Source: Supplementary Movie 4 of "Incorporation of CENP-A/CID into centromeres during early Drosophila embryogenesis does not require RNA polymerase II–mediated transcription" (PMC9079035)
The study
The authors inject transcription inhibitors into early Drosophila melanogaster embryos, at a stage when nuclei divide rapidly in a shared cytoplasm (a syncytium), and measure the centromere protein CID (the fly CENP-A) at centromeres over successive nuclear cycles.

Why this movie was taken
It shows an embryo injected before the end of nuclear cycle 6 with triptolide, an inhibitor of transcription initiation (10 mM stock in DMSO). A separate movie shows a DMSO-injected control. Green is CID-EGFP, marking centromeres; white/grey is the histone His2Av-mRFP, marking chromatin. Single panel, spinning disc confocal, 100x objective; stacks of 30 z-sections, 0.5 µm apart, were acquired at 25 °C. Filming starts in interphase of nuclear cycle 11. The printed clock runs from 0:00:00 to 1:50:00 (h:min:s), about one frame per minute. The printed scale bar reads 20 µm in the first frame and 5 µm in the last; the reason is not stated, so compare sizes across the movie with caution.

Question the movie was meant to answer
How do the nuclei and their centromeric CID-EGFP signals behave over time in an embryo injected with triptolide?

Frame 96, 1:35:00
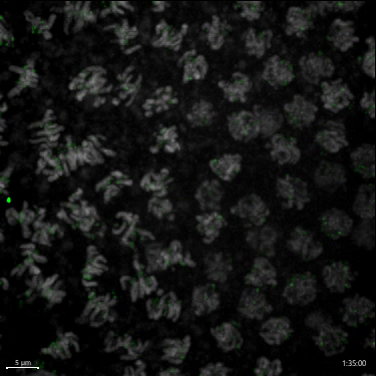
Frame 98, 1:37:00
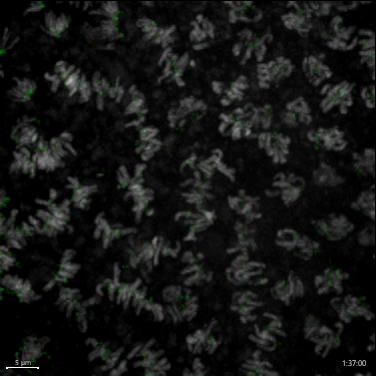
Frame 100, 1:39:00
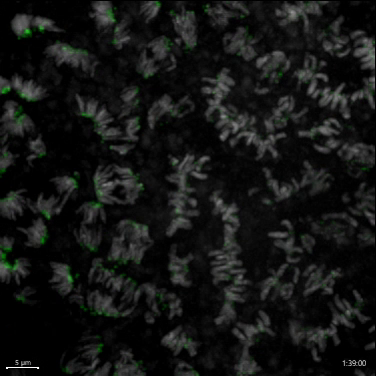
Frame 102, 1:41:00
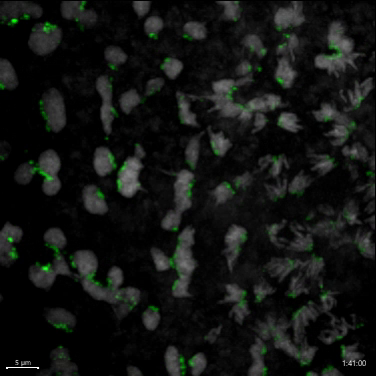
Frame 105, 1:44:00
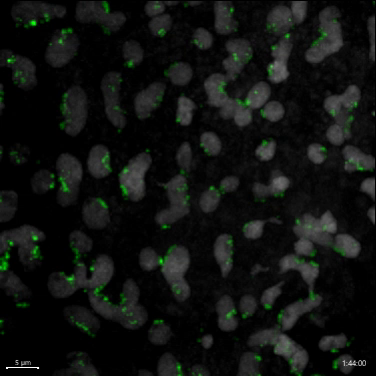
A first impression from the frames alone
Neighbouring chromosome sets join into long shared metaphase plates, only in mitosis 14. Frames: at 1:35-1:40 sets line up end to end into continuous plates many chromosomes long, and one then splits lengthwise into two elongated masses with CID on their outer faces. Mitosis 13 shows mostly separate figures. Inference: adjacent spindles fuse or act together, perhaps because furrows or spacing fail without zygotic products. The ordered splitting suggests fused spindles can still biorient a whole row. Surviving two-genome nuclei could contribute to some plates.

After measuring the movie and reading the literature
Neighbouring dividing nuclei line up in shared plates
In two of two fly embryos with transcription blocked, chromosome sets of neighbouring nuclei ran together into long rows at the extra fourteenth division and many large, multi-lobed masses followed, but crowding alone predicts about as much contact.

What could not be shown comes first. Spindle fusion and furrow failure are untested, since tubulin, membrane and depth are missing. Random placement of ordinary mitosis 13 figures on mitosis 14 positions gives 0.27-0.75 of chromatin in objects over 10 um in triptolide, depending on the inputs, against 0.52-0.63 observed; in alpha-amanitin it gives 0.16-0.42 against 0.51-0.52. Contact is thus not clearly beyond crowding.

What is seen is still striking. In 2 of 2 embryos with transcription blocked, chromosome sets in the extra mitosis 14 run into long rows; in 2 of 2 control embryos mitosis 13 figures stay separate. In triptolide the share of chromatin in long objects is 0.52-0.62 at the peak and 0.00-0.05 in the same embryo's mitosis 13. I traced one plate: about four nuclei, separate until prophase, meet and form one row within 2-3 minutes. Wide plates show centromere rows on opposite faces. In the last frame 18 of 68 objects are longer than 8 um, with a median of 4.8 times the centromere signal of small objects; controls in interphase 14 have 3 of 134 and 1 of 106.

'Only in mitosis 14' is wrong. Alpha-amanitin mitosis 13 has short chains and fused masses, and some mitosis 14 plates start from enlarged nuclei.

I infer that sets collide and that some join. Measurements against joining: intensity along the large objects is no more continuous than in large objects of interphase 14 and controls, so touching nuclei are not excluded, and touching would also raise the centromere signal. Arm directions of neighbours are not aligned in 6 of 6 mitosis 14 frames, by an unvalidated measure. The traced plate's own split is lost at a repeated image and jump. In mitosis 13 contact lies below chance in triptolide, at or below in DMSO, but not clearly so in alpha-amanitin, so loss of separation is an inference.

The paper calls this mitosis 'highly abnormal' and shows such rows in Figs 1a and 2a without describing them. Collisions of sets in metaphase, with three sets dividing into two triploid nuclei, are known in maternal-haploid embryos, and fused neighbouring spindles are usual when furrows are weak. What is left as new is the setting and how common it looks. Imaging spindles and membranes in three dimensions in an extra mitosis 14 with transcription intact would separate crowding from a missing zygotic product.

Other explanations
1. Crowding with furrows intact and no joining: not excluded, about 25%. Median neighbour distance is 5.1-5.4 um in triptolide M14 and 6.6 um in M13, and random placement predicts similar contact; continuity does not separate merged from touching. Against: persistent large outlines and opposite CID rows. 2. Overlap in projection: deeper, dim nuclei are in the traced row; contributes, about 10% as main cause. 3. Polyploid or failed nuclei from M13: real for some (3-6 of 77-85 objects >8 um in triptolide I14), but not the traced plate; about 5% as main cause. 4. Bridged anaphases: reported (about 25% in M13 after triptolide, Fig. 2d); can enlarge the final masses but do not make metaphase rows. 5. Triptolide side effect: unlikely alone, as alpha-amanitin does the same. The stronger reading, fused spindles acting as one: arm directions of neighbours were not aligned beyond shuffled in 6 of 6 M14 frames (p 0.17-0.62), and reached p 0.04 in 1 of 9 M13 frames (alpha-amanitin frame 31); the measure was not validated on a positive case.

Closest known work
Nearest: PMC5374399 (opened). In maternal-haploid embryos chromosome sets collide in syncytial metaphase or anaphase (87 collisions); in one case three sets join in metaphase and divide into two triploid nuclei, shown with 3D tracking. Same: joining of sets and joint division. Left as new here: many rows per field, in the extra M14 under transcription block, without 3D proof. PMC10153138 (opened): Bitesize loss weakens furrows and fuses neighbouring spindles; it lists several other actin and trafficking genes with the same result. PMC4359736 (opened): dynamin loss removes metaphase furrows and gives rings around more than one DNA mass and tripolar spindles. PMC3616919 (opened): zygotic en and early asynchrony and spacing; no plates in the passages read. PMC9485224 (abstract only): fused neuroblasts with dual spindles. Edgar and Datar 1996, cited for the premature M14, was not available to open, so an earlier description is possible.

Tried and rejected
Rejected: one pre-existing giant nucleus as source of the traced plate; a triptolide-only effect. Came out against the strong claim: density null, axis alignment, intensity continuity. The density null is approximate: nuclear counts differ by frame (104 at frame 89, 89 at 93), and it depends on the figure library. First version returned no output. Not done: counting plates, tracing more than one plate, z depth.

